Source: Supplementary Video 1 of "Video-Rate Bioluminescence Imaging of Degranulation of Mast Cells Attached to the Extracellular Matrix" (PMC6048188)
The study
The authors test whether video-rate bioluminescence microscopy can follow secretion from single living mast cells. They use RBL-2H3 cells (rat mast cell line) stably expressing neuropeptide Y, a secretory granule cargo, fused to Gaussia luciferase (NPY-GLase).

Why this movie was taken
It is the recording of a cell attached to a glass-bottom dish, without matrix gel. Cells were sensitized with anti-DNP IgE, then given the antigen DNP-BSA (50 ng/mL) in buffer with the luciferase substrate coelenterazine, at 37°C. Coelenterazine enters cells poorly, so light is meant to report NPY-GLase outside the cell. Luminescence is shown in cyan, superimposed on the bright-field image according to the caption. Single panel, 20x objective, focus 2 µm above the cell bottom. Exposure 500 ms per frame, about 0.5 s apart; the printed clock runs from 0:00:59.703 to 0:03:30.217. Playback is 10x. No scale bar is visible in the frames supplied; whether clock zero is antigen addition is not stated.

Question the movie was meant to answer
Does the luminescence signal change over time in the presence of antigen, and if so, when and where relative to the cell?

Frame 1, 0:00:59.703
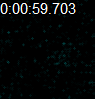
The RBL-2H3 mast cell stores NPY-GLase in secretory granules, where it has little access to coelenterazine. In mast cells generally, multivalent antigen such as DNP-BSA crosslinks IgE held on the FcεRI receptor. Lyn and Syk then signal through LAT and PLCγ, calcium is released from stores and enters from outside, and SNARE proteins fuse granules with the plasma membrane. Each fusion should let luciferase meet its substrate, so light would report cargo reaching the outside, at the release site first and then fading as enzyme diffuses away or is inactivated. The experiment asks when and where along the attached cell this happens.

At this moment the cell shows no clear secretory burst. Luminescence is only sparse, dim specks across the field, mostly at the level expected of camera noise in a 500 ms exposure. One loose patch of specks is slightly denser and probably marks the cell; if real, it could come from low basal secretion, enzyme retained on the surface, or a little coelenterazine leaking inside. No cell outline is visible here, so the signal cannot yet be assigned to an edge or the cell body. Because clock zero may not be antigen addition, this quiet state could be either before stimulation or a lag after it.

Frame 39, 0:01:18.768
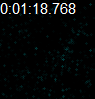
The mast cell is still not releasing enough NPY-GLase to be detected as a burst. Over these 19 seconds no site brightens and stays bright, and the scattered specks change position from one exposure to the next, as camera noise does. The denser patch is hard to make out in some single exposures, but photons summed over the whole interval keep falling in the same area, about three times as many there as in the surrounding field. They fill a compact body with one narrow extension, the shape of an attached cell with a process. The patch therefore very probably is the cell, and its summed light supplies an outline that single exposures lack. The source is weak and steady: surface-held enzyme, slow basal release or slight coelenterazine entry would all fit. It neither grows nor spreads, so there is no sign of a build-up.

If antigen is already present, the cell is probably still in its signaling lag. In RBL cells generally, receptor crosslinking and the calcium rise precede granule fusion by tens of seconds to minutes. These steps are invisible to this reporter, and single small fusions could also fall below the noise, so silence here does not mean the cell is inactive.

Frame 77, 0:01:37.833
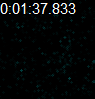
The mast cell has still not begun detectable secretion of NPY-GLase. Over these 19 seconds no site rises above the flicker between exposures, and a few specks that seem to line up in the latest exposure are no brighter than others elsewhere, so they are not evidence of release along a cell edge.

The faint, denser patch again recurs in about the same region without a clear gain or loss. This favours a steady weak source at the cell over chance clustering, but cannot separate surface-held enzyme, basal release or slight coelenterazine entry. Roughly 38 seconds of recording now give a flat baseline against which any later burst can be judged. If antigen is already acting, the granules are probably still awaiting enough calcium signal to fuse, or are fusing too sparsely to detect; if it has not yet arrived, this is simply the resting state.

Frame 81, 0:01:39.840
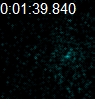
The mast cell has now released a sudden pulse of NPY-GLase, the first clear secretory event in this recording. Luminescence is at baseline at 0:01:38.335, and by the next exposure a broad, uneven cloud has appeared over the faint patch and beyond one side of it, so release began within about half a second. Half a second later the cloud is wider and dimmer, and it is thinner still at 0:01:39.840. Small soluble proteins typically spread over many micrometres in that time, so this fits granule cargo escaping through a fusion pore and diffusing into the medium. Lysis or coelenterazine entry would more likely give a longer-lasting glow.

A compact spot stands out near the cloud's centre as it disperses, and persists while weakening. It is probably cargo leaving the granule slowly or held at the fusion site, though a second, smaller fusion is possible. One granule cannot be told from several fusing together. Set against the cell shape built up from the quiet exposures, the spot lies within the cell's footprint, toward one side, and the cloud is somewhat stronger on the side away from the cell's centre. That suggests release off-centre, but whether from the top, side or underside of the cell is not resolved.

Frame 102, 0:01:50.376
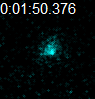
The mast cell has released a second pulse of NPY-GLase from a different site, so secretion here comes as discrete events rather than a continuous rise. The first cloud had largely dispersed within about two seconds, leaving a weak spot at its site that lingers for several seconds. That lag supports cargo held at or slowly leaving the fusion site, though slow basal release could look similar.

No build-up precedes the new pulse: its site is at background at 0:01:49.874 and strongly luminous half a second later. The total light is similar to the first pulse's opening exposure but is concentrated in a core, so this exposure probably caught fusion sooner after it began. The site lies at the opposite margin of the cell-shaped patch, and a fainter fan of enzyme spreads mostly away from the cell, with a steep edge on the cell side. Release at or near the cell's edge would do this, with the cell body or the narrow cell-glass gap hindering diffusion on the inner side. Position at the patch's own margin makes a neighbouring cell an unlikely source.

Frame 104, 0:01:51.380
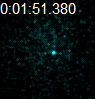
The second pulse of NPY-GLase separates into a fast and a slow fraction. Most of the enzyme leaves within a second: half a second after the bright core, it forms a wide cloud, and by 0:01:51.380 only a thin haze remains over a much larger area. Widening while dimming points to diffusion and dilution, although Gaussia luciferase's known rapid inactivation may add to the loss.

A second fraction stays as a compact, bright spot where the core was brightest. It is probably cargo still held in the granule matrix, leaking through a narrow pore or bound to the membrane; another fusion at the same place is also possible. The first pulse left a spot too, so two-phase release may be common here.

The cloud spreads first mainly away from the core's steep edge, yet faint enzyme later surrounds the spot. Any barrier, such as the cell body, therefore slows diffusion on that side rather than blocking it. The compact start also supports this fusion having been caught early.

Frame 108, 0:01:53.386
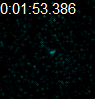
The mast cell has now lost most of the soluble fraction of its second pulse, while a small amount of NPY-GLase stays at the release site. The surrounding haze is much thinner at 0:01:51.881 and keeps falling, so that by 0:01:53.386 the extra light over the field is about a fifth of its peak, as expected when freed enzyme diffuses into a large volume and possibly inactivates. The compact spot outlasts most of the cloud without spreading or clearly moving, so this cargo is confined, by the granule matrix, a narrow pore or the membrane.

The spot does not decay smoothly: it dims at 0:01:51.881, is bright again at 0:01:52.383, then weakens to a faint remnant by 0:01:53.386. A flickering fusion pore, letting substrate in or enzyme out intermittently, could do this, as could a small extra fusion at the same place. Photon noise from so few molecules may also contribute, and the recovery produces no new cloud, so it is not evidence of another full release. No other site has begun secreting.

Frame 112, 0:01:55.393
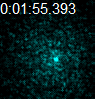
The mast cell has fired a third pulse of NPY-GLase, beside the second release site and only about four seconds after that pulse. The old site holds just its faint remnant at 0:01:53.888; half a second later an intense, elongated core covers it and the adjacent area. Within another second the enzyme has thinned into a haze across much of the field, the same fast dispersal as before. The cloud is more evenly spread around its core, so this site probably faces less hindrance to diffusion.

Two spots emerge as it clears: a brighter one at the new site, still strong at 0:01:55.393, and a weaker one at the old site, which soon fades. A neighbouring granule probably fused, perhaps with renewed leakage from the old one. Compound exocytosis, in which granules fuse with one another, is known in mast cells and could do this, but so could separate fusions under a shared local calcium rise. The shorter gap hints at accelerating secretion, though three pulses cannot establish it.

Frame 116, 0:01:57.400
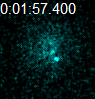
The mast cell has fired a fourth NPY-GLase pulse, this time back at the second release site, while the third site beside it has not yet emptied. At 0:01:56.397 the third cloud is fading but still holds over a third of its peak light, and a faint remnant marks the second site; by the next exposure a two-lobed core with a surrounding halo appears there, and half a second later it has thinned to a wide haze with a spot indistinguishable in position from the second pulse's. The two lobes could be two granules fusing almost together, or one release spreading unevenly. As in the second pulse, enzyme spreads mainly away from the cell, which again fits release near its edge. Reopening or fuller opening of the second granule could explain the repeat, as could an adjacent granule fusing at the same place or into the first.

The third site's spot has stayed compact for about three seconds without clear decline, though the display saturates at its centre. Because Gaussia luciferase generally inactivates quickly, such steady light suggests that fresh enzyme or substrate keeps meeting, probably as trapped cargo dissolves slowly. Its persistence through the new burst shows that neighbouring sites discharge independently in time.

The gaps have shortened from about eleven to four to two and a half seconds, strengthening the case for accelerating, clustered secretion, perhaps under rising calcium; compound fusion remains possible.

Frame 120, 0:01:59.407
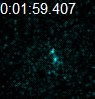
The mast cell has fired a fifth pulse of NPY-GLase, about one second after the fourth, so the gaps are still shortening. At 0:01:57.902 an intense core covers the third site's lingering spot and extends beyond it, away from the site of the second and fourth pulses. The freed enzyme is a wide haze half a second later and keeps thinning, but it is still well above background at 0:01:58.905 and not gone by 0:01:59.407. Three pulses in under four seconds have outpaced clearance, so enzyme briefly accumulates in the nearby medium.

The third site's spot reappears in the same place, dimmer by 0:01:59.407 but still distinct. Its granule may have widened its pore and discharged much of its remaining cargo, or an adjacent granule may have fused, perhaps into the first; light spread from the bright core prevents a choice.

The second site's small spot, renewed by the fourth pulse, also persists through this burst with small fluctuations and no new cloud. Retained cargo with intermittent leakage, or photon noise, fits this. Repeated release at these two neighbouring places supports a local cluster of fusion-ready granules or long-lived fusion sites, though the cause of the clustering remains unknown.

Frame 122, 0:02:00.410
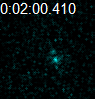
The mast cell has paused between large pulses, while two neighbouring release sites keep giving off NPY-GLase light at different rates. No new cloud appears, and about 2.5 seconds have passed since the fifth pulse, longer than the one-second gap before it. The shortening of gaps has therefore not continued, which weakens the case for steady acceleration and fits irregular bursts from a local cluster.

Of the two spots seen at 0:01:59.407, one drops sharply by 0:01:59.909 and is only weak and diffuse afterwards, so its retained cargo is probably running out or its pore is narrowing. The other stays compact and bright through all three exposures, ringed by a faint halo at 0:01:59.909 and 0:02:00.410. That halo is probably enzyme leaking slowly from the granule matrix or through a narrow pore, though a small fresh fusion or optical blur could contribute. Such different behaviour a short distance apart suggests that emptying depends on each granule's own pore and matrix, not only on a shared calcium signal.

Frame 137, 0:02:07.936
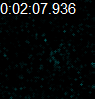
The mast cell has stopped firing detectable NPY-GLase pulses, and its two lingering release sites are running down. The brighter site loses most of its light by 0:02:01.915, then persists as a weak, uneven patch until 0:02:06.933. The other site flickers, with a small rise at 0:02:03.922 that makes no cloud and is probably photon noise. By 0:02:07.936 only a loose cluster of faint specks remains. A quick drop with a slow tail fits granule cargo that mostly empties and leaves a matrix- or membrane-held residue, although enzyme inactivation or pore closure would also dim it.

The thin glow around the sites and across the field falls too, probably as earlier-released enzyme is diluted or inactivated without being replaced.

About ten seconds without a new cloud is similar to the first gap, supporting a clustered burst followed by a lull. Perhaps the local fusion-ready granules are used up or calcium has dipped; neither is visible here.

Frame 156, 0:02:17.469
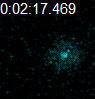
The mast cell has resumed secretion with a sixth NPY-GLase pulse, so the lull was a pause rather than exhaustion of its releasable granules. The weak light over the cell shows no progressive build-up through 0:02:16.967; half a second later a small bright core sits inside a wide, fairly even halo, so release began within about half a second. The core is not at the sites of the recent cluster. It lies at, or just beside, the site of the first pulse, on the other side of the cell, so this place too appears able to release more than once. The distant field is still dark, so the enzyme has been spreading only briefly; the core is likely cargo still leaving the granule or held at the fusion site. The even halo suggests little hindrance to diffusion on any side, as for release onto medium above the cell rather than at its very edge.

Nearly 20 seconds separate this pulse from the fifth, the longest gap since secretion began. Antigen-stimulated RBL cells show calcium oscillations that correlate with granule exocytosis (PMC4133723), and a new calcium rise could have triggered this fusion; delivery or priming of another granule, or chance timing, fits equally well.

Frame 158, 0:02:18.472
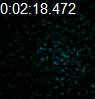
The mast cell's sixth pulse is dispersing, and this site is keeping much less NPY-GLase behind than several earlier ones. By 0:02:17.970 the halo has widened and thinned, while a dimmer but still compact spot marks the release site. By 0:02:18.472 enzyme is a sparse haze over much of the field, and the site holds only a weak patch, hardly brighter than scattered specks around it.

The third site's spot stayed bright for about three seconds, whereas this one fades within one. Its granule probably emptied quickly through a well-opened pore, or held less matrix-bound cargo. Pore closure with rapid luciferase inactivation would look similar, and a smaller pulse would leave a residue nearer the noise.

The haze thins gradually in all directions from the site, which still fits free diffusion. No second fusion has followed in this second, so the cell has not yet shown another rapid cluster.

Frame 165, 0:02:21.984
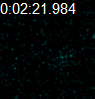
The mast cell has returned close to baseline after its sixth pulse, with no new cloud in the 4.5 seconds since that pulse appeared. The freed NPY-GLase haze is already thin at 0:02:18.974 and mostly gone by 0:02:20.981, first from the outlying medium and last around the release area, as expected for enzyme diluting away from its source and probably also inactivating.

A loose, weak patch remains over the cell through 0:02:21.984, flickering without growth. It occupies the same area as the faint patch seen before any pulse and is only somewhat brighter, so most of it is probably the cell's steady background light, whether surface-held enzyme, basal release or slight coelenterazine entry. The small excess is probably enzyme lingering near the membrane or in the spent granule, and the site itself gives weak light for a few seconds before fading.

The quiet already slightly exceeds the gaps within the earlier cluster, so this fusion has not set off a rapid series. That fits an isolated fusion, perhaps because few neighbouring granules are primed or calcium rose only briefly. A bright speck at the field's edge appears in a single exposure and cannot yet be called secretion.

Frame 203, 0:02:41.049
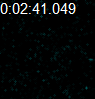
The mast cell shows no new secretory pulse in these 19 seconds, and the light over it has settled back to about its level before the first pulse. The loose patch is hard to see in some single exposures, but summed over the interval it keeps the same cell-like shape and stays about three times brighter than the surrounding field. The small excess left after the sixth pulse fades over roughly ten seconds, as leftover enzyme washing away or inactivating would; the remainder holds nearly steady. Two sources therefore seem to be present: a transient residue from the pulse, and a weak steady one belonging to the cell, such as basal release, surface-held enzyme or slight coelenterazine entry. After six pulses the surrounding medium is hardly brighter than before the first, so released enzyme does not build up lastingly here.

About 23.6 seconds have passed since the sixth pulse, the longest lull since secretion began. The cell may lack primed granules or sit between calcium rises, but the previous lull ended in fusion, so exhaustion cannot be inferred. The earlier speck at the field's edge does not persist, which fits noise rather than secretion.

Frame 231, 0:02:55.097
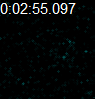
The mast cell remains in its lull, with no new NPY-GLase cloud in any exposure up to about 38 seconds after the sixth pulse.

The weak patch persists. It comes and goes in single exposures, recognizable at 0:02:43.558, harder to see at 0:02:45.564, and present again at 0:02:52.588 and 0:02:55.097, but the summed light over the cell is steady through the interval and close to that before the first pulse. The flicker is therefore mostly photon noise on a constant weak source, whether basal release, surface-held enzyme or slight coelenterazine entry. Brighter specks at 0:02:48.073 and 0:02:55.097 neither stay in place nor spread, so they are no more than photon noise or, at most, tiny leaks.

The cell shows no sign of lysis, which would probably have released a large, lasting glow. Why fusion has paused, whether from lower calcium or too few primed granules, remains unresolved.

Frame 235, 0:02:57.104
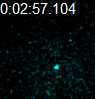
The mast cell has ended its roughly 38-second lull with a seventh pulse of NPY-GLase, so it still had granules able to fuse. The site is at background at 0:02:55.097 and intensely luminous half a second later, with no build-up beforehand. Light grows further at 0:02:56.100, when a larger, uneven core sits inside a broad cloud. Fusion late in the first exposure could explain this, but cargo still leaving the granule, or a second granule fusing beside it, would look similar.

By 0:02:56.602 the core has collapsed into haze around a compact spot, which stays sharp and bright at 0:02:57.104 while the haze thins. Unlike the sixth site, this one has kept cargo, probably in the granule matrix or behind a narrow pore.

The enzyme spreads mainly away from the faint patch. If that patch marks the cell, this fits release near its edge into open medium, with the cell body slowing diffusion on the other side.

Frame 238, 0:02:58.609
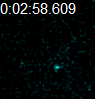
The mast cell's seventh release site is still holding NPY-GLase in place while the enzyme it set free clears away. The haze thins over each exposure and is close to background by 0:02:58.609, about three seconds after this pulse began. The compact spot stays fixed and bright but declines steadily, losing roughly a third of its light between 0:02:57.104 and 0:02:58.609, with a faint fringe around it. This is the slow fraction seen at the third site, and unlike the sixth site, which lost most of its spot within a second.

Over the same time the cloud loses about two thirds of its light, so the two pools are limited by different steps: dilution, probably with inactivation, in the medium, and slower escape or inactivation at the site. Cargo is probably dissolving gradually from the granule matrix or passing a narrow pore, and the fringe could be that leak, although blur and photon noise could also produce it. No neighbouring site has fired, so a second rapid cluster has not begun.

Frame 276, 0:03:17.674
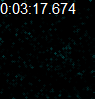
The mast cell has released a small eighth pulse of NPY-GLase, about 16.5 seconds after the seventh. At 0:03:11.653 the field is at background; half a second later a faint, broad, speckled cloud covers the margin of the cell where the second and fourth pulses arose and the medium just outside it. It spreads and thins at 0:03:12.657 and is hardly detectable by 0:03:13.159, leaving no compact spot. Its light is about a quarter of the first pulse's and only a few percent of the third's. The abrupt start and rapid dispersal match the earlier releases, so this is probably a granule with little cargo, or one that emptied fully, or a fusion on a face of the cell less well placed for detection. Because so few photons were caught, its exact site is uncertain. Releases this small are near the limit for this reporter, so smaller ones may go unseen.

The seventh site has meanwhile run down: its fixed spot is much dimmer by 0:03:01.619, a faint speck by 0:03:05.131, and no longer distinguishable from noise at 0:03:17.674. A fast drop with a weak tail fits a granule losing most of its cargo within seconds while a little stays bound to matrix or membrane. The broader weak patch over the cell outlasts the spot, which supports a separate, steady source there. The sixth, seventh and eighth pulses are all isolated in time, unlike the second to fifth.

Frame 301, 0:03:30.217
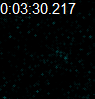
The mast cell ends the recording at rest, with no new NPY-GLase cloud in these 12.5 seconds, about 18 seconds after the small eighth pulse. The weak patch over the cell recurs at 0:03:19.681, 0:03:21.688 and 0:03:30.217 and nearly disappears at 0:03:26.203, but its summed light is close to that before the first pulse, so the flicker is mostly photon noise on a steady source. A brighter speck at 0:03:28.210 has gone from that place two seconds later and left no haze, so it is probably noise or at most a tiny leak.

Luminescence therefore does change in the presence of antigen, as eight abrupt, local pulses that decay within seconds, with no lasting rise. Such timing fits granule exocytosis better than lysis or coelenterazine entry. A 38-second lull earlier ended in fusion, so this one cannot show exhaustion. The releases lie within or at the margins of the cell-shaped patch, but the height of each site and the dependence on antigen remain unproven, with no independent outline and no antigen-free control here.

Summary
RBL-2H3 mast cells store NPY-GLase in granules. In mast cells generally, antigen crosslinks IgE-bound FcεRI, calcium rises, and granules fuse with the plasma membrane; here that step should expose luciferase to coelenterazine. The field stayed near background from 0:00:59.7 to 0:01:38.3, apart from a steady faint patch whose summed light has the shape of a cell with one process. A first pulse then appeared within half a second. A second was seen at 0:01:50.4, followed by a third, fourth and fifth at about 0:01:54.4, 0:01:56.9 and 0:01:57.9 in a small area. After a lull, a sixth was seen at 0:02:17.5, a seventh at about 0:02:55.6 and a small, faint eighth at 0:03:12.2. Each released enzyme that widened into a thin haze and largely cleared within seconds, by diffusion and probably inactivation; during the rapid cluster the haze overlapped from one pulse to the next. Several sites also kept a compact spot, as at 0:01:51.380 and 0:02:00.410, probably cargo held in the granule matrix, behind a narrow pore or on the membrane. No lasting glow built up, and the recording ended near baseline at 0:03:30.217.

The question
The movie answers partly. When is clear: luminescence changes as eight abrupt pulses, not a steady rise. The baseline (0:00:59.703), dispersing second pulse (0:01:51.380), lingering sites (0:02:00.410) and quiet periods (0:02:41.049, 0:03:30.217) show this. Speed, locality and dispersal fit exocytosis better than lysis or coelenterazine entry. Where is answered in part: the sites lie within or at the margin of the cell-shaped patch. The second, fourth and seventh are close to its edge and sent enzyme mainly outward, whereas the sixth spread evenly. The bright-field outline is not visible in this file and the view is flat, so top, side and underside cannot be told apart. Antigen dependence and delay are unproven, because no antigen-free control is shown and clock zero is undefined.

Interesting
First, release has fast and slow phases, and sites differ: the third and seventh kept bright spots for about three seconds, while the sixth lost most of its spot within one. Pore width or matrix binding may vary between granules. I am confident of the difference, less of its cause. In HeLa cells, plain Gaussia luciferase diffused away rapidly while an MMP-2 fusion stayed as spots for a few seconds (PMC3182179), so the cargo partner can matter. Imaging NPY-GLase with a pH-sensitive or membrane marker by TIRF, or comparing a cargo that binds the matrix less, would test it.

Second, release returned to the same places. The fourth pulse came from the second's site, the fifth covered the third's, and the sixth lay at or beside the first's. Pulses two to five also came within about eight seconds. A granule reopening, compound fusion, a favoured docking site or a shared calcium rise could explain this; eight events are too few to decide. Simultaneous calcium imaging, electron microscopy and event statistics across many cells would help.

Third, the cell-shaped patch was present before the first pulse and was about as bright at the end. I am confident that it is real, because the same shape recurs in separate stretches of the recording, but not of its cause: basal secretion, surface-held enzyme or slight coelenterazine entry. Antigen-free recordings, blocking fusion by depleting SNAP-23 or VAMP8, which act in mast cell degranulation (PMC4575180), and washing or surface protease treatment could separate these.

